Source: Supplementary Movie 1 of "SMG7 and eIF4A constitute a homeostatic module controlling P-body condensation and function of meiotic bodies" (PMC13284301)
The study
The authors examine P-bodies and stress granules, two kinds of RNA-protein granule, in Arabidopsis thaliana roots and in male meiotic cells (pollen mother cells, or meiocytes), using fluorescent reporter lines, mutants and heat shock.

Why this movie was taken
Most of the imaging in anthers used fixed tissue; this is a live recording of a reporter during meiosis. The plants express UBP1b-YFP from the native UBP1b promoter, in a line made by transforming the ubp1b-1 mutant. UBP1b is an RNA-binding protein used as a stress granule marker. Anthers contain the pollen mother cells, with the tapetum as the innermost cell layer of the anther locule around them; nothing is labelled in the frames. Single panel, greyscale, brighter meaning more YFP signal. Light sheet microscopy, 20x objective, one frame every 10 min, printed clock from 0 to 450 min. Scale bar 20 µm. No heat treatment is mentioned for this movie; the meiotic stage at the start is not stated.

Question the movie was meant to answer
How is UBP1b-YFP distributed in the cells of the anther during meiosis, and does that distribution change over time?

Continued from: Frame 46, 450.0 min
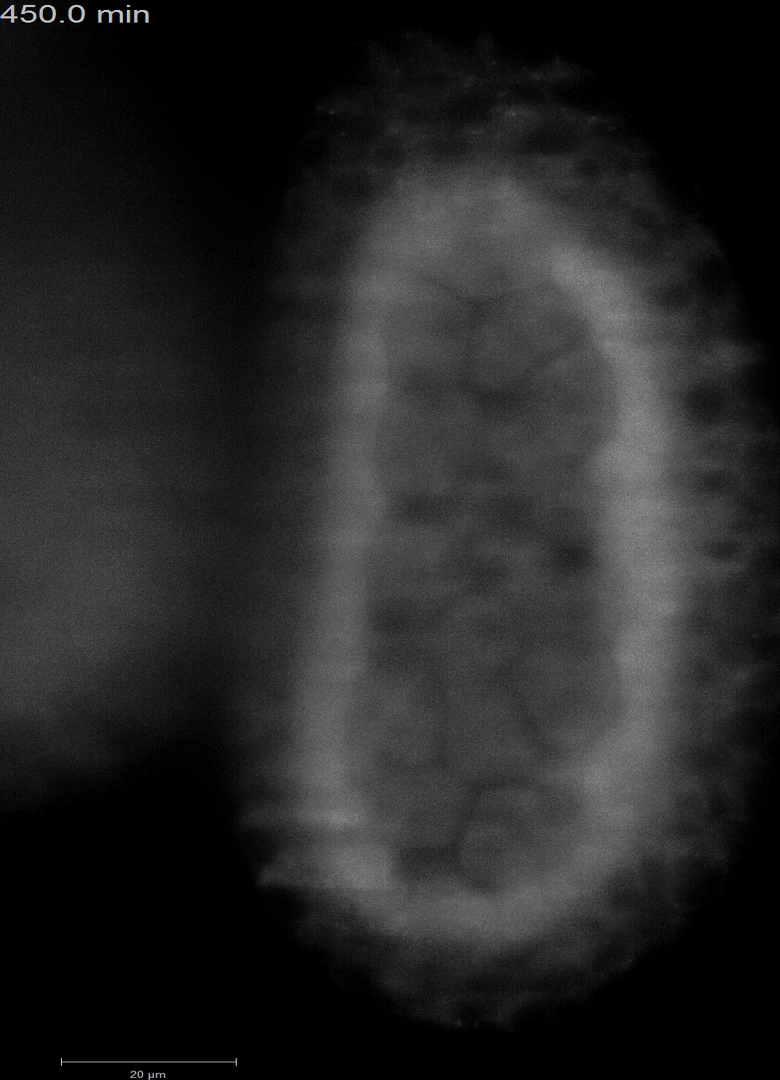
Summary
An anther locule houses pollen mother cells inside a nourishing tapetum. Native-promoter UBP1b-YFP was strongest in the probable tapetum throughout and weaker and mostly dispersed in the meiocytes. Brightness fell by about a third in both tissues, so bleaching could explain that decline.

The meiocytes had almost no visible foci until 40 min, two to four at 50-70 min, and about four to ten faint ones per frame from 80 to 200 min. Some recurred in nearly the same place for over an hour, the most easily followed from 150 to 260 min. UBP1b-poor centres about 5 µm across, probably nuclei, sharpened from 230 to 300 min. Between 310 and 330 min they filled in, from base toward tip, as expected if nuclear envelopes broke down at the end of prophase I, and many interiors were briefly brighter than their surroundings. Darker zones reappeared at 350-370 min and had mostly filled by 420 min, possibly nuclei or organelle bands between or during the two divisions. At 450 min UBP1b was spread through most of each cell, thin dark boundaries separated meiocytes, and no tetrads were visible. All stages are inferred, because no chromosomes or spindles were marked.

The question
UBP1b-YFP is mainly diffuse, richer in the probable tapetum than in the meiocytes, at every time shown (0, 120, 240, 360 and 450 min). Its distribution inside meiocytes does change. A minor fraction condenses into small foci that become more numerous over the first two hours and remain sparse until about 300 min. Dark centres become clear at 240-300 min, disappear by 330 min, and partly return at 370-410 min. The movie shows limited condensation, not the large-scale granule formation known from heat shock.

The answer is partial. The broad pattern is clear, but small granules could be lost in deep-tissue blur or beneath the bright tapetal signal, a slow shift of plane could contribute to the rise in foci, stages are inferred, and the record stops before tetrads.

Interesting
First, the dark centres fill almost together, slightly earlier at the base, as chromosome imaging also found (PMC7012603). Neighbouring meiocytes may share cell-cycle signals, perhaps through cytoplasmic channels like those described in tobacco meiocytes (PMC8138938). I am fairly confident in the order, less so in the cause. Imaging with tubulin and nuclear-envelope markers would test the stage, and channel-defective plants the coupling.

Second, foci form without heat, some last over an hour, and none is recognisable after the presumed prophase exit. Condensates might dissolve at division, but stronger internal patchiness then makes faint foci harder to tell apart, so this is weakly supported. A second granule marker, faster volumetric imaging and photobleaching recovery would identify the foci and measure exchange.

Third, some zones at 380-410 min are elongated, with brighter cytoplasm beside them. Their onset and duration suit interkinesis (PMC8509889), but their shape suits organelle bands, which should last until the second division ends (PMC9640475). My confidence is low. Mitochondrial or plastid markers imaged with a histone reporter would decide.

